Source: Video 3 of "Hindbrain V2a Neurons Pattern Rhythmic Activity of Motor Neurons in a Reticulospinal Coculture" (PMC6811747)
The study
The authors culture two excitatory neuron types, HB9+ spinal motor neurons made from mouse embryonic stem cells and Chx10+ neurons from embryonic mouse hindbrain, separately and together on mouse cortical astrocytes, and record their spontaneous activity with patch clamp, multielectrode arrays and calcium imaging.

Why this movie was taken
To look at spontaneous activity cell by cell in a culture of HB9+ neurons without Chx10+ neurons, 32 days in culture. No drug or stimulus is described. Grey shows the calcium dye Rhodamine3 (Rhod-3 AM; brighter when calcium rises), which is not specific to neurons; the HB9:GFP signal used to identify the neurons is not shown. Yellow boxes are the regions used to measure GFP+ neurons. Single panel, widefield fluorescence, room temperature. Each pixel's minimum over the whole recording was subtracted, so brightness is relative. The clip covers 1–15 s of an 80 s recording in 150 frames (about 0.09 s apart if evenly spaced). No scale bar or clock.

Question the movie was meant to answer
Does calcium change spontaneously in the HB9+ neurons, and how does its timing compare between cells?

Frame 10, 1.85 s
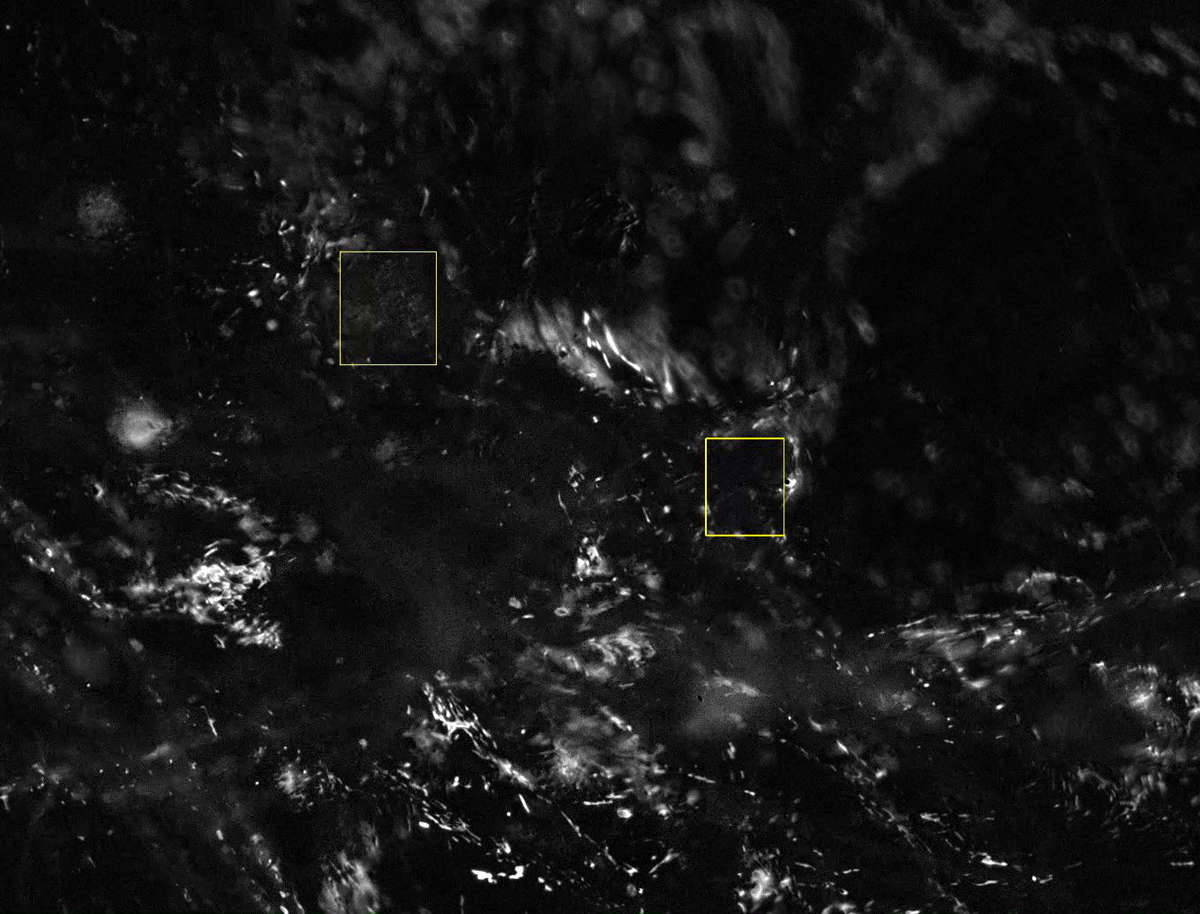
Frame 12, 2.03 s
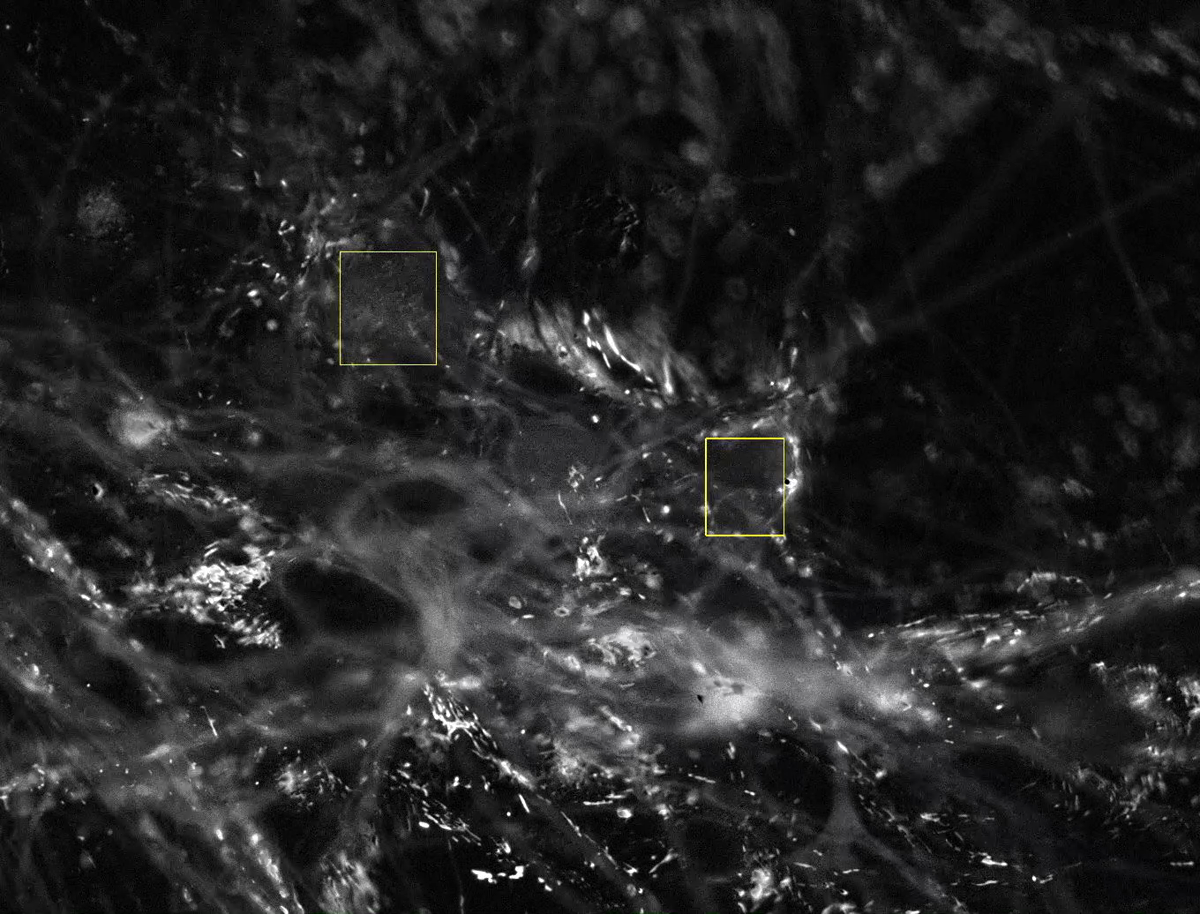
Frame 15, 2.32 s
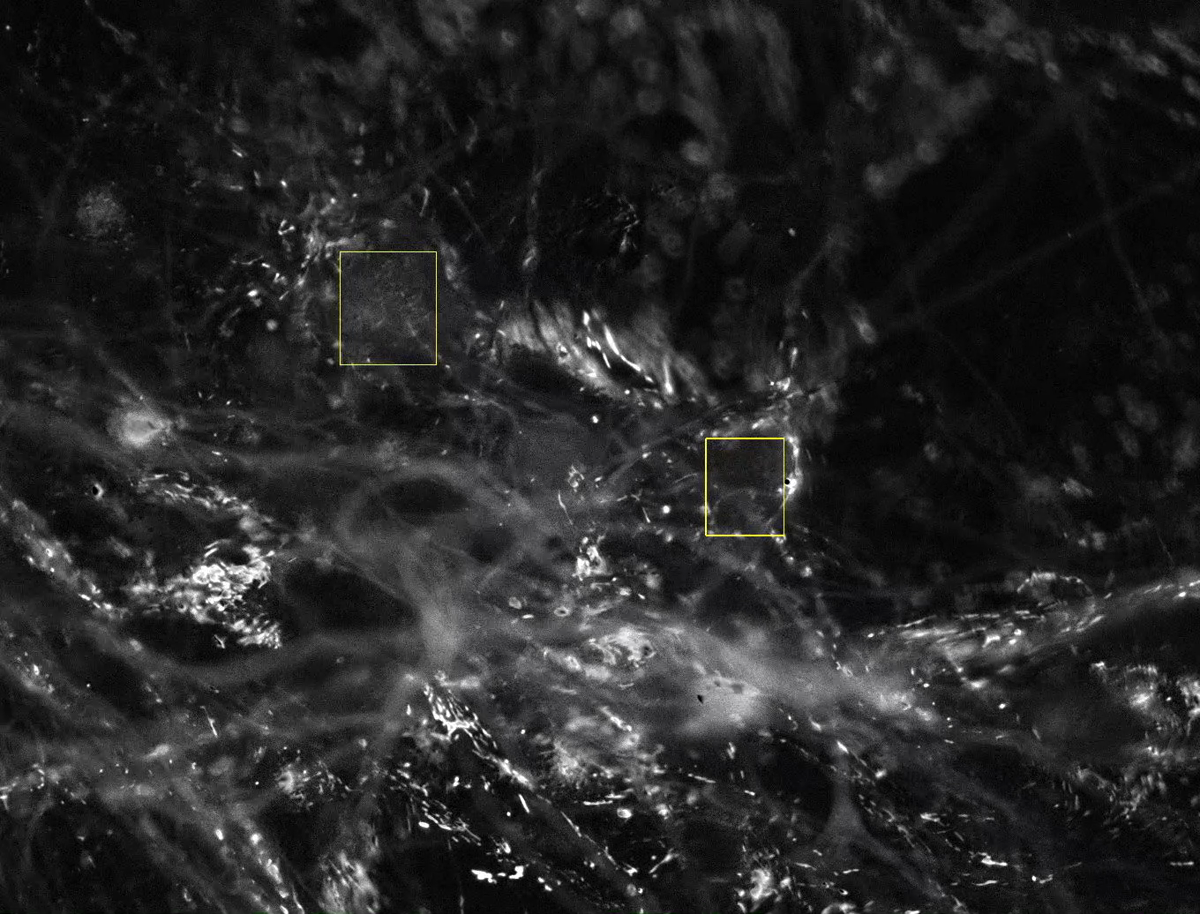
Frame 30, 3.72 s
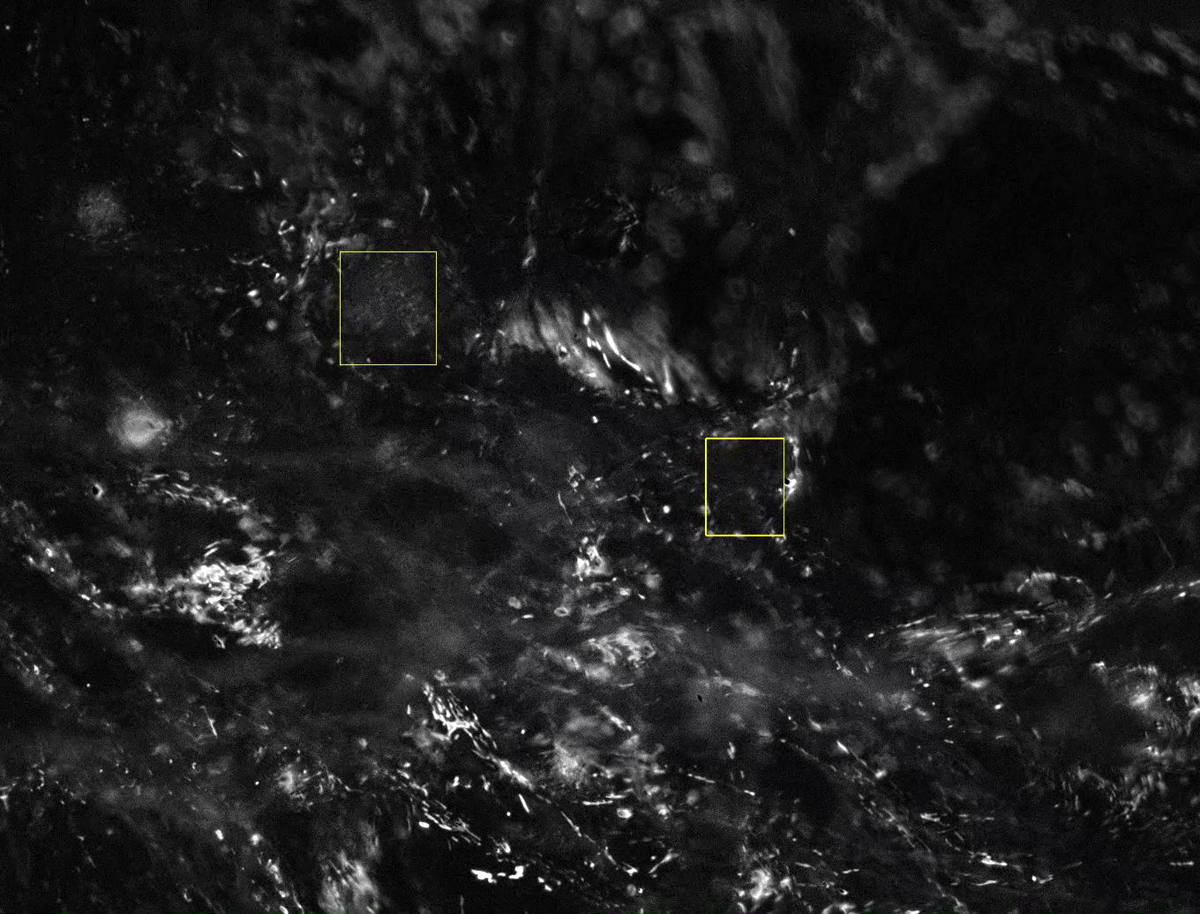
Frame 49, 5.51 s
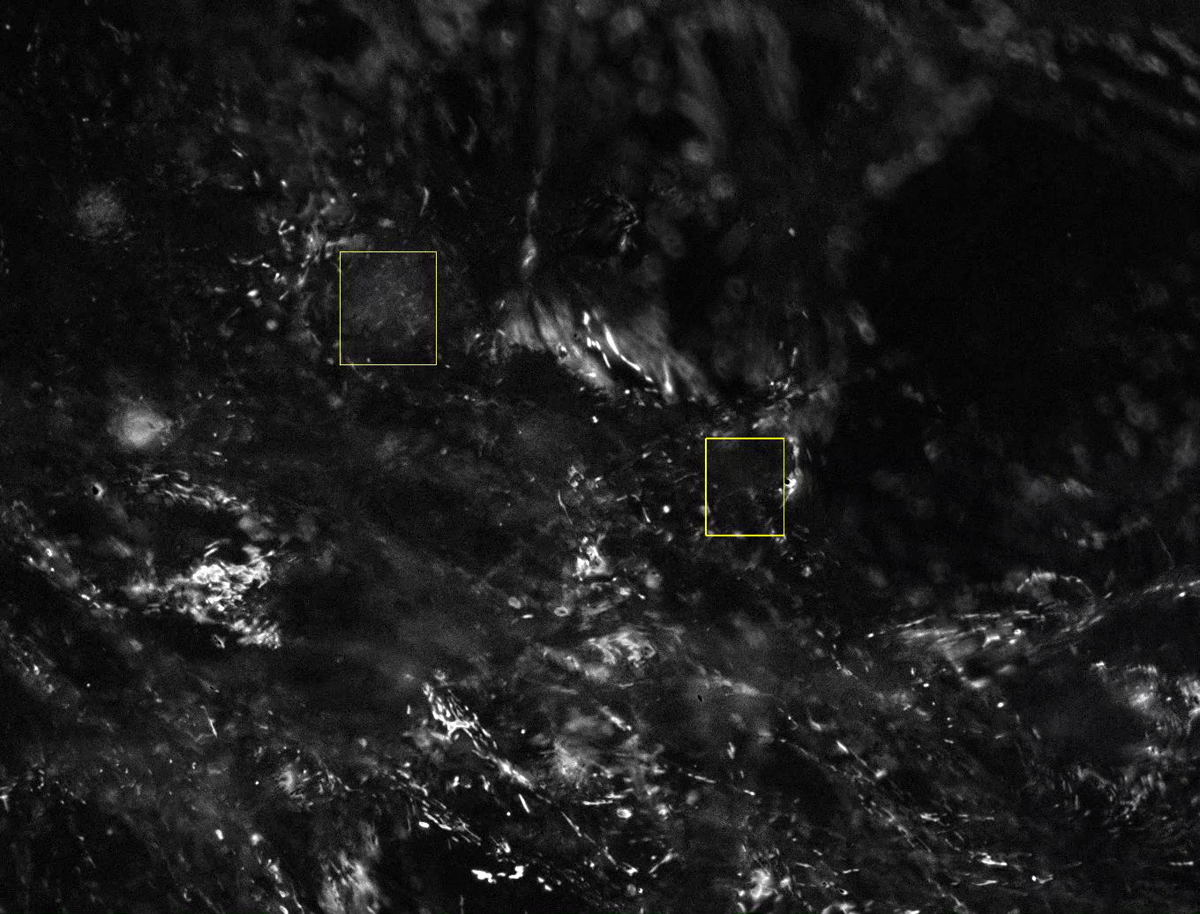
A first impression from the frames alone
An independent neuron speeds up about threefold and resumes firing 0.4-0.75 s after every burst onset. Seen: the process and its distant branches give matched one-frame jumps at 1.09, 2.60, 3.82, 5.42, 6.17, 6.64, 7.01, 7.48, 7.77, 8.42, 8.99, 9.74, 10.30, 10.77, 11.15, 11.62, 12.09, 12.46, 12.93 and 14.34 s. Intervals shorten from 1.2-1.6 s to 0.4-0.5 s. It mostly does not jump with the network. After the five burst onsets its next transient comes after about 0.75, 0.47, 0.57, 0.37 and 0.56 s, and its one long late gap (12.93 to 14.34 s) contains burst five. Known: intrinsic spiking can outlast synaptic block in spinal cultures. Inference: this is a pacemaker that the bursts may reset or briefly inhibit, rather than one that is simply uncoupled. At its late fast rate a 0.4-0.6 s wait could also arise by chance.

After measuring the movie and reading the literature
One neuron keeps firing through its neighbours' bursts
In a dish of motor neurons that burst together, one branched nerve-cell process fires about one to two times a second on what looks like its own schedule, and the pause it was said to take after each group burst disappears once events hidden inside the bursts are counted.

The evidence is one unit, 23 events and five bursts in 14 s. Nothing here tests whether it is HB9+, a pacemaker or synaptically driven.

The movie shows a 32-day HB9+ culture whose dense mesh brightens together five times. The first reader saw a beaded process on another schedule and proposed a pacemaker reset or inhibited by each burst.

The unit is real. Averaged frame differences light three separated pieces while the mesh stays dark, and an untargeted decomposition finds the same set. Jumps are confined to the process, unlike its surround. Thirteen events kept out of the template still match in size across three pieces (r=0.94-0.99), so one branching cell is the simplest inference. The lower-left piece is contaminated by network fibres.

The pause is not there. The reader missed clear events in bursts 1 and 5, and a listed event coincides with the start of burst 3. An event follows within four frames of onset in five of five bursts, so none shows the proposed silence. Three of five have an event within two frames, against 2.24 by chance (p=0.39). The same kind of test detects a planted full lock or planted silence (p=0.014 each), and weak injected events were recovered in burst frames. With five bursts, partial drive or a very short reset remains possible.

The speeding is weaker than claimed. With all events the interval falls from 1.01 to 0.50 s, twofold (p=0.005). Counting only events of at least 6 SD it is lost (p=0.33-0.67): large events keep their rate while small ones are added. Noise is steady and early clipping small, but this is one post hoc step with no tested cause.

Other movies give mixed support. Five components in Video 2 and two units under CNQX in Video 8 show no excess coincidence, though counts are small. In Video 6 the HB9+ soma fires between bursts yet is clearly burst-coupled (p=0.003), so independence is not general. None tests a post-burst pause.

The paper reports the class: irregular, drifting spikes in patched HB9+ cells (Fig 2F), asynchronous calcium spiking with some mature synchrony, spikes between coculture bursts, and CNQX-resistant spiking. Fig 3F plots only the two synchronous boxed somata. PMC7198714 reports asynchronous intrinsic spiking at 1.7 events/s under CNQX, near the 1.6/s here. What remains new is small: one unlabelled unit with such timing during drug-free bursting.

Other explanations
(1) Burst reset or inhibition (reader): 0/5 bursts show silence in frames 0-4, shift tests null. A reset shorter than about 0.1-0.3 s is untestable here. In the paper GABA-A block left mean HB9+ rate flat (Fig 6J), which is indirect population evidence only. About 4%. (2) Cell firing alone but partly driven by bursts, like the Video_6 soma: 3/5 coincidences, indistinguishable from chance. About 20%. (3) Several coupled cells rather than one: held-out amplitudes r=0.94-0.99 favour one cell; gap junctions not excluded. (4) Artefact (focus, flicker, compression, glow): jumps are confined to the process, absent from its surround and 4-18 SD; rejected. (5) Real speeding after burst 2: depends on including 4-6 SD events, post hoc, one step; cause untested.

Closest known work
Nearest: PMC6811747 (opened, source): same cells; asynchronous and irregular HB9+ spiking, spikes between coculture bursts, CNQX-resistant spiking; no burst-triggered timing and not this unit. PMC7198714 (opened, passages): embryonic spinal slice cultures; CNQX abolishes bursts and leaves asynchronous intrinsic spiking at 1.7 +/- 1.1 events/s/channel in 34% of channels; similar rate to the 1.6/s here, but under block, by MEA, in slices. Left as new: only that one unlabelled unit keeps such timing during drug-free bursting of an HB9+-only culture. PMC13171287 and PMC6450901 (search abstracts only, not opened): weakly population-coupled cortical neurons.

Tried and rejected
Burst reset: shift tests with both event lists, null, with planted lock and planted silence as positive controls. Missed events: injection into burst frames. Circular template: held-out events. Robust speeding: fails at thresholds of 6 SD and above. Early black clipping and changing noise as causes of few early weak events: small or flat. Artefact: local background and difference images. My earlier claim that all three other movies show independent units: withdrawn, Video_6 soma is burst-coupled. Literature searches.

